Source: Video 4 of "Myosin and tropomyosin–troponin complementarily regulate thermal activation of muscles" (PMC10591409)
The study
The authors heat muscle proteins locally with an infrared laser (1,455 nm) and test how temperature affects isolated myofibrils and the sliding of actin-based filaments on myosin, with and without calcium.

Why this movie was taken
It is one of three movies of the same preparation at high, medium and low heating; this is the low level. There are no cells. Thin filaments rebuilt from rabbit fast skeletal actin, tropomyosin and troponin lie on glass coated with rabbit fast skeletal heavy meromyosin (a myosin fragment), in relaxing solution with ATP and almost no calcium (pCa 9). Actin is labelled with rhodamine-phalloidin (white); this dye dims when warmed. Starting temperature is 23°C. The laser focus is marked by a yellow circle, not visible in the first and last frames; heating periods on skeletal myosin were 2 s. The rise is 3.2, 3.0 and 2.6°C at 10, 30 and 50 µm from the focus. Single panel, 30 frames per second, about 7 s, clock at top left. Scale bar 10 µm.

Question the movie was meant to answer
Do the filaments move before, during or after mild heating without calcium, and if so, which ones and how?

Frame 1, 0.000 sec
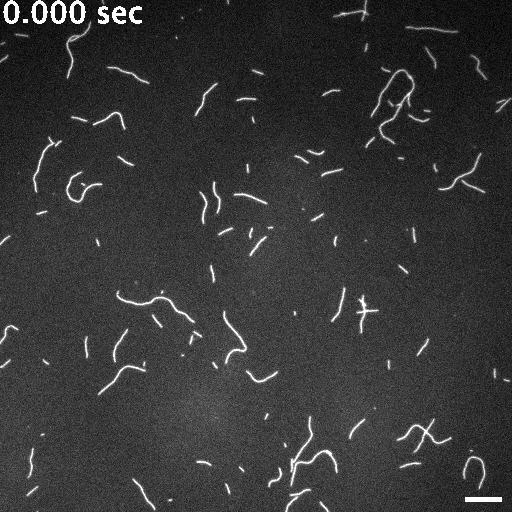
Each bright thread is a thin filament rebuilt from actin, tropomyosin and troponin, and only its actin is visible, through rhodamine-phalloidin. The unlabelled heavy meromyosin beneath carries the two motor heads of skeletal myosin, which use ATP to bind actin, swing and release, so surface-fixed heads push a filament along its own axis. In fast skeletal muscle, calcium binding to troponin lets tropomyosin shift away from the myosin-binding sites on actin. At pCa 9, troponin should hold tropomyosin in the blocking position, leaving ATP-charged heads few places to attach strongly. The regulatory strand is thought to fluctuate between positions even without calcium, so the experiment asks whether about 3°C of warming shifts that balance enough to start sliding.

The preparation is at 23°C and unheated, with no laser circle present, and should be switched off. Filaments from about 1 to over 20 µm long, some sharply bent, lie scattered in all directions. Most are crisp along their whole length, so they are probably held close to the glass, perhaps by weak or occasional contacts with heads, rather than drifting in solution. One frame cannot show whether they are stationary; their positions now are the reference for any later sliding.

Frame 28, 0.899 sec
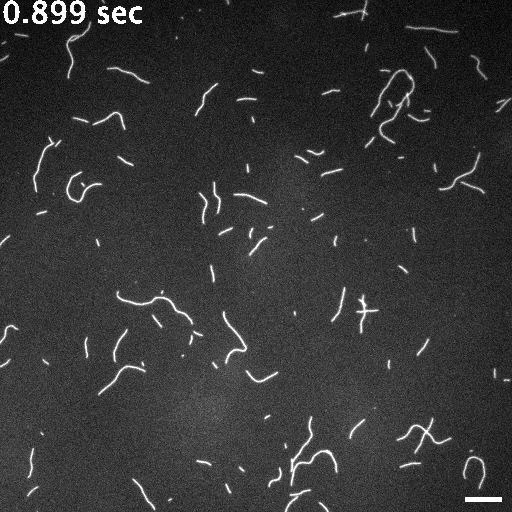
The thin filaments are switched off in the unheated, calcium-free solution: over 0.9 s nearly all keep their places, and even the long, bent ones hold their paths. In other motility assays, calcium-activated regulated filaments on skeletal heavy meromyosin slide at about 6 µm/s near this temperature (6.4 µm/s at 25°C, cardiac troponin, PMC7179743), so steady sliding would be obvious here. This fits tropomyosin covering most myosin-binding sites, so that too few heads attach strongly to drive travel. One exception is slow: a short filament pointing at the end of a longer, arched one creeps toward it by about 0.3 µm. A few heads could be pushing it, but so small a shift could also be diffusion along loose contacts.

The filaments are not frozen, however. Some bend at a free end while the body stays in place, and some very short ones pivot on the spot. Such back-and-forth movement without net travel is probably thermal bending about a few weak or brief contacts with heads. It supports the earlier idea of loose tethering and argues against every filament being locked down along its length by rigor-like heads, so sliding should remain possible if sites open.

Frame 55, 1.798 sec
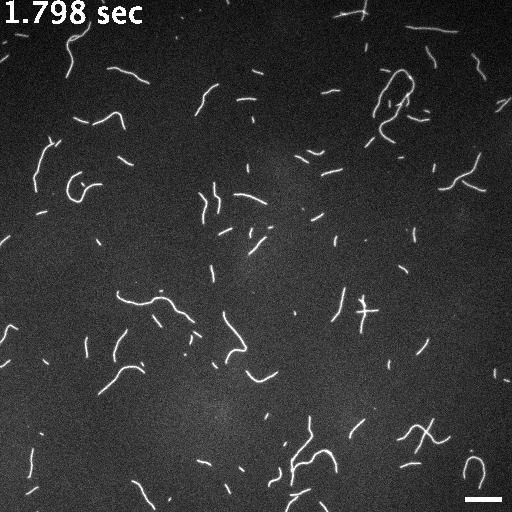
The thin filaments stay switched off through a second 0.9 s without calcium or heat. Almost none moves along its axis, and the long, bent ones keep their paths. With no laser circle and no general dimming of the rhodamine-phalloidin, the preparation is probably still at 23°C, so this extends the unheated baseline to about 1.8 s. The one short filament that was creeping toward its arched neighbour gains about another 0.3 µm in the same direction, still more than ten times slower than calcium-activated sliding. Its persistence hints that a few heads find open sites on it, perhaps because its troponin-tropomyosin coat is incomplete, although slow diffusion along loose contacts is not excluded.

What other movement there is stays local. Very short filaments tilt on the spot, and the free end of a long, wavy filament shifts by well under a micrometre while its body holds its course, as expected from thermal motion about sparse, weak contacts with heavy meromyosin. Tropomyosin's fluctuations at this temperature evidently do not expose enough sites, for long enough, for heads to move most filaments. Any sustained sliding during heating should therefore stand out against this background.

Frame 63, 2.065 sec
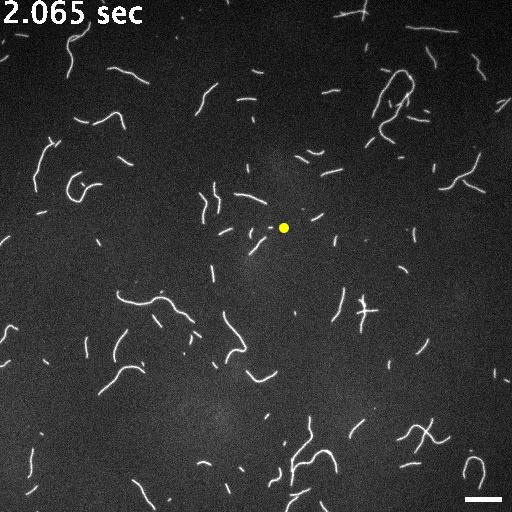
Heating has only just begun, and the thin filaments are still switched off. The laser marker first appears at about 2.07 s, so nearly all of this interval extends the unheated, calcium-free baseline to just over 2 s, again without sliding. Even beside the focus, the short filament only tilts slightly in place and its curved neighbour flexes a little, as expected from thermal motion about loose contacts with heavy meromyosin.

In other work, infrared heating of a thin water layer settles within tens of milliseconds, so the proteins near the focus are probably already approaching 26°C. The rhodamine-phalloidin there looks slightly dimmer, which would fit warming, but one frame is too little to be sure.

The lack of travel does not yet show that regulation withstands this heat. At a few micrometres per second, a filament would move only about 0.1 µm in one frame, so any delay in tropomyosin's shift or in head attachment cannot be judged yet.

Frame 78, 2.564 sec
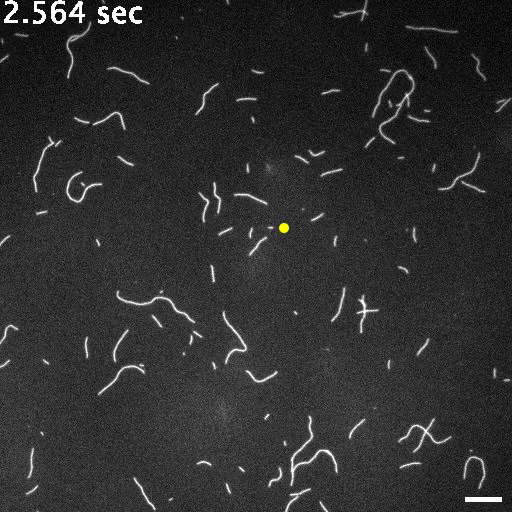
Regulation is holding against mild heating in nearly all filaments: half a second in, those near the focus, probably about 3°C warmer, are still not sliding. At several micrometres per second they would have travelled at least 1 µm, yet the short filament beside the focus and its longer neighbours keep their positions, as do the long, bent filaments farther away. The filament just below and to one side of the focus shifts by only about 0.2 µm, mostly sideways, so this is probably thermal motion about loose contacts.

Two filaments about 20 µm from the focus begin to bend more sharply after holding their shape for the 2 s before heating. A short, shallow arc draws one end in by roughly 0.5 µm, and a longer, kinked one draws its lower end in by about 0.3 µm. A few heads pushing one segment toward an anchored part would do this, but thermal bending of loosely held ends would too.

A brief delay in heating or head attachment now looks a poor explanation for the lack of travel, since both should take well under half a second. Most likely tropomyosin still blocks too many sites for heads to drive sustained sliding, even if warming exposes a few more. Very slow creep, or activation that builds more gradually, remains possible for the rest of the 2 s pulse.

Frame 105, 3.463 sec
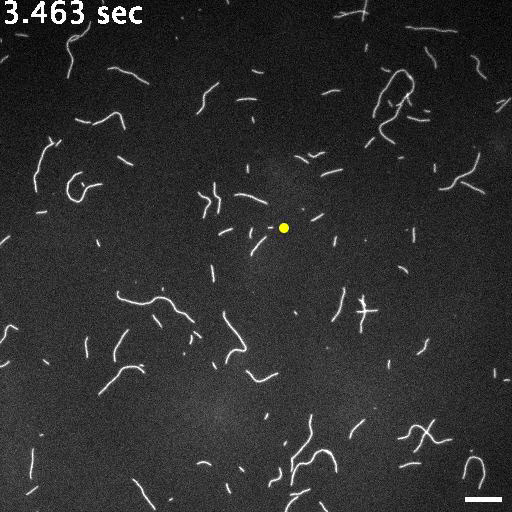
Mild heating has now lasted about 1.4 s, and the thin filaments are still not travelling. At several micrometres per second even a late start should have shown, yet the short filament beside the focus and the long, bent filaments keep their places. This suggests that tropomyosin still covers most myosin-binding sites after about 3°C of warming.

The main event is local buckling. About 20 µm from the focus, the kinked filament draws its lower end in by a further 1 µm or so while its bend bows outward and its upper end moves much less. Its length along the curve stays near 8 µm, so it is bending in the plane of the glass rather than tilting away from it. A few heads pushing the lower segment against an anchored part would produce this shape, and the change came after 2 s of near stillness without heat. Thermal bending of a loosely held segment remains possible, since a single filament cannot show that warming was the cause. The short arc at a similar distance also stays more bent than before heating.

The filament just below the focus swings its far end sideways by less than half a micrometre and straightens where it had bent, consistent with thermal motion about loose contacts.

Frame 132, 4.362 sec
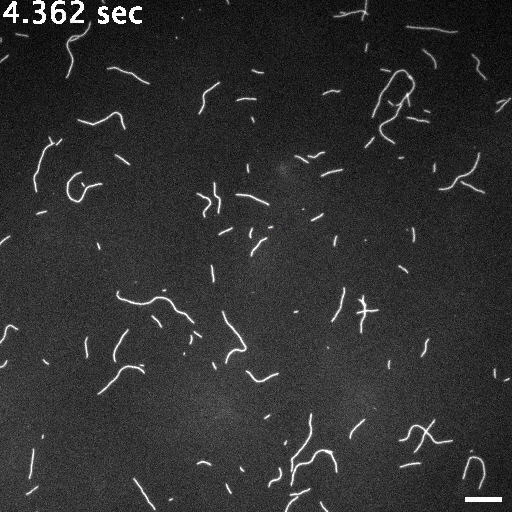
Most thin filaments stay switched off through the whole mild pulse, but a few creep near its end. The laser marker disappears at about 4 s, roughly 2 s after onset, and most filaments, including the long, bent ones, are still where they were. Rhodamine-phalloidin brightens again by about 5% near the focus within roughly 0.1 s, as expected on cooling.

The filament just above the focus, about 12 µm away, had hardly moved for 3.4 s. It now advances along its axis by about 0.5 µm, nearly all while the laser is still on, and then stops. Two short filaments nearly 50 µm from the focus also start in the last half second of heating, and each shifts by about 0.8 to 1 µm, continuing briefly after the laser goes off. They go in different directions, which argues against stage drift. The filament that was already creeping before heating closes the gap to its arched neighbour without clearly speeding up.

The timing makes it plausible that mild warming lets occasional heads find briefly exposed sites, at no more than about 1 to 2 µm/s. With so few movers, diffusion along loose contacts remains possible. Either way, roughly 3°C has not released tropomyosin's block enough for most filaments to slide.

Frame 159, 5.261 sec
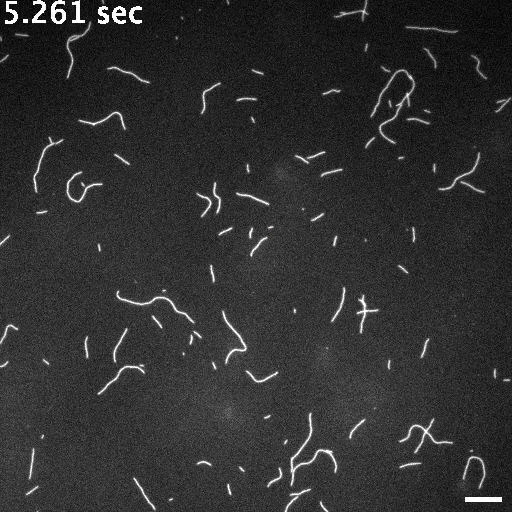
The thin filaments quieten after cooling. In the roughly 1.2 s since the laser marker disappeared, the preparation has probably returned close to 23°C, and the creep seen around the end of heating is dying out. The filament above the focus does not advance, and one short filament nearly 50 µm away adds only about 0.4 µm before stopping. The long, bent filaments keep their paths, so the mild pulse has left no delayed or spreading activation.

Shape changes persist in some filaments and reverse in others. The kinked filament about 20 µm from the focus stays bent, while the short arc at a similar distance straightens and its end comes to touch a neighbour. The filament just below the focus smooths out the kink at its near end while both ends stay almost in place, which favours thermal bending there over heads pushing a segment against an anchor. About 20 µm from the focus, a very short filament swings from nearly horizontal to nearly upright around a fixed position, probably on one or a few loose contacts with heavy meromyosin.

Diffuse, shifting patches of rhodamine-phalloidin are probably filaments moving in solution above the focal plane, distinct from those held at the glass.

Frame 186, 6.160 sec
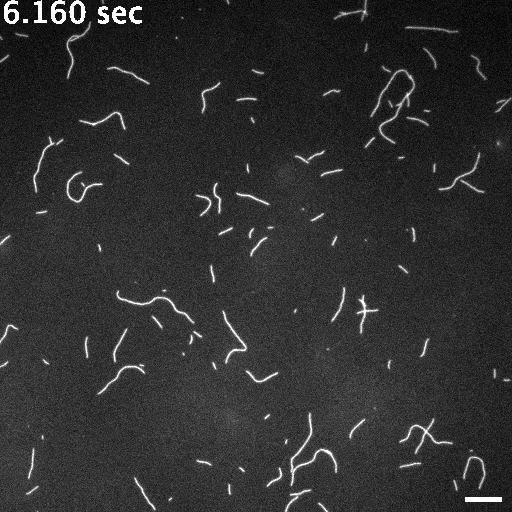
The thin filaments remain switched off about 2.2 s after the laser marker disappeared, by now longer than the heating pulse itself. The filament above the focus, which advanced about 0.5 µm late in the pulse, has not moved on. Stopping on cooling is what brief, heat-assisted pushing by heads would predict, but a single thermal slip that ended by chance would look the same. It does rule out lasting activation of that filament.

Movement is again mainly local. Near the focus, a short filament swings its upper end sideways by about 0.4 µm while its lower end stays put, consistent with thermal bending about loose contacts. The bent filament about 20 µm away rounds its kink into a smooth arc without travelling. It does not straighten, so contacts along it probably still hold the curve.

Far from the focus, near the large arched filament, a short filament becomes sharp where there had been only a diffuse patch. It has probably drifted down from solution to the glass; one view cannot show whether heavy meromyosin has captured it.

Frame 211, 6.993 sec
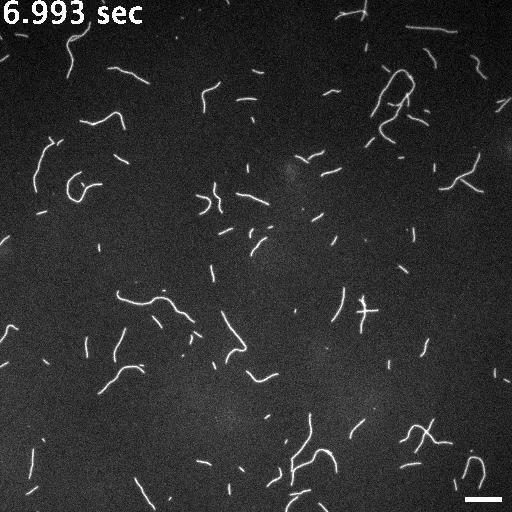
Most thin filaments end the movie as they began, switched off, about 3 s after the mild pulse. None slides steadily along its axis in this last 0.8 s, and the long, bent filaments keep their paths. The remaining movement looks thermal: near the focus, a very short filament tilts by roughly 15° about a fixed position, and its neighbours flex slightly without advancing. The curled filament about 20 µm from the focus has still not straightened.

Across the movie, unheated, warmed and cooled filaments mostly behave alike. A handful shifted along their axes by about 0.3 to 1.5 µm, or buckled, mainly during heating or just after it, so a faint effect of warming is possible. The likeliest explanation is that, without calcium, troponin keeps tropomyosin over most myosin-binding sites at about 26°C, so only rarely do enough heads attach together to move a filament.

This movie alone cannot prove that, because no filament shows fast sliding that would confirm that the heavy meromyosin here is fully able to propel it. That needs calcium or the stronger-heating movies.

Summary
Heavy meromyosin heads fixed to the glass can use ATP to push thin filaments, but only where tropomyosin leaves myosin-binding sites open. At pCa 9, troponin without bound calcium should hold tropomyosin over those sites. From 0 to about 2.07 s, at 23°C, nearly all filaments kept their places while short ones pivoted and free ends flexed, as expected from thermal motion about sparse, weak contacts. From about 2.07 to 4 s the laser warmed the proteins by about 3°C. Rhodamine-phalloidin dimmed by about 5% near the focus and recovered afterward, consistent with real warming, yet most filaments still did not slide. A few buckled or, late in the pulse, crept by up to about 1 µm. From 4 to 6.99 s this creep largely died out and most filaments stayed where they were.

Tropomyosin's block therefore probably held overall at about 26°C, with rare, slow exceptions that may reflect slight heat-assisted exposure of sites. This fits other work in which thin filaments with cardiac troponin on skeletal heavy meromyosin needed more than about 35°C to slide without calcium (PMC7179743).

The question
Almost no filaments travel before, during or after mild heating. The 0.000 and 1.798 sec frames give the unheated baseline, 3.463 sec shows filaments beside the focus still in place 1.4 s into heating, and 5.261 and 6.993 sec show no delayed activation. The exceptions are short or slow. One filament about 60 µm away crept throughout. The filament just above the focus advanced about 0.5 µm late in the pulse and then stopped, and two short ones nearly 50 µm away began creeping at the same time. Of about 70 filaments followed, none shifted more than 0.2 µm along its axis in the 2 s before heating (the constant creeper is not in this count), seven did during it, and five did in the 2 s after.

The movie clearly answers whether fast, sustained sliding of most filaments occurs: it does not. It leaves open whether warming causes the rare creep. The companion movies, which are separate preparations, show that the assay can move filaments: with calcium they all travel before heating, and with medium heating at pCa 9 most slide and buckle.

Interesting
1. The short filament about 60 µm from the focus creeps roughly 2 µm toward its neighbour at about 0.4 µm/s, starting before heating and with no clear change at laser onset. It may lack some troponin-tropomyosin, letting a few heads push it, or may diffuse along loose contacts. The direction is clear, the cause uncertain. Labelled tropomyosin, and a no-ATP or no-myosin control, would help.

2. The kinked filament about 20 µm from the focus buckles during heating: its lower end retracts about 1.5 µm within the pulse and over 2 µm by 6.993 sec, without recovering, while its length along the curve stays near 8 µm. Heads pushing it against an anchor would explain this, and filaments buckle in a similar way in the stronger-heating movies, although thermal bending between tethers remains possible. I am confident that the bend persists and less so about force. Repeating the pulse with and without a myosin inhibitor would test it.

3. The creeping filament touches its neighbour's end by about 3.6 s, and a short arc about 20 µm from the focus touches another by 5.261 sec. The creeper's rear end then moves on by about 1 µm while the neighbour's far end stays put, so it is probably sliding alongside the neighbour rather than annealing end to end. Two-colour filaments would show whether such pairs overlap.

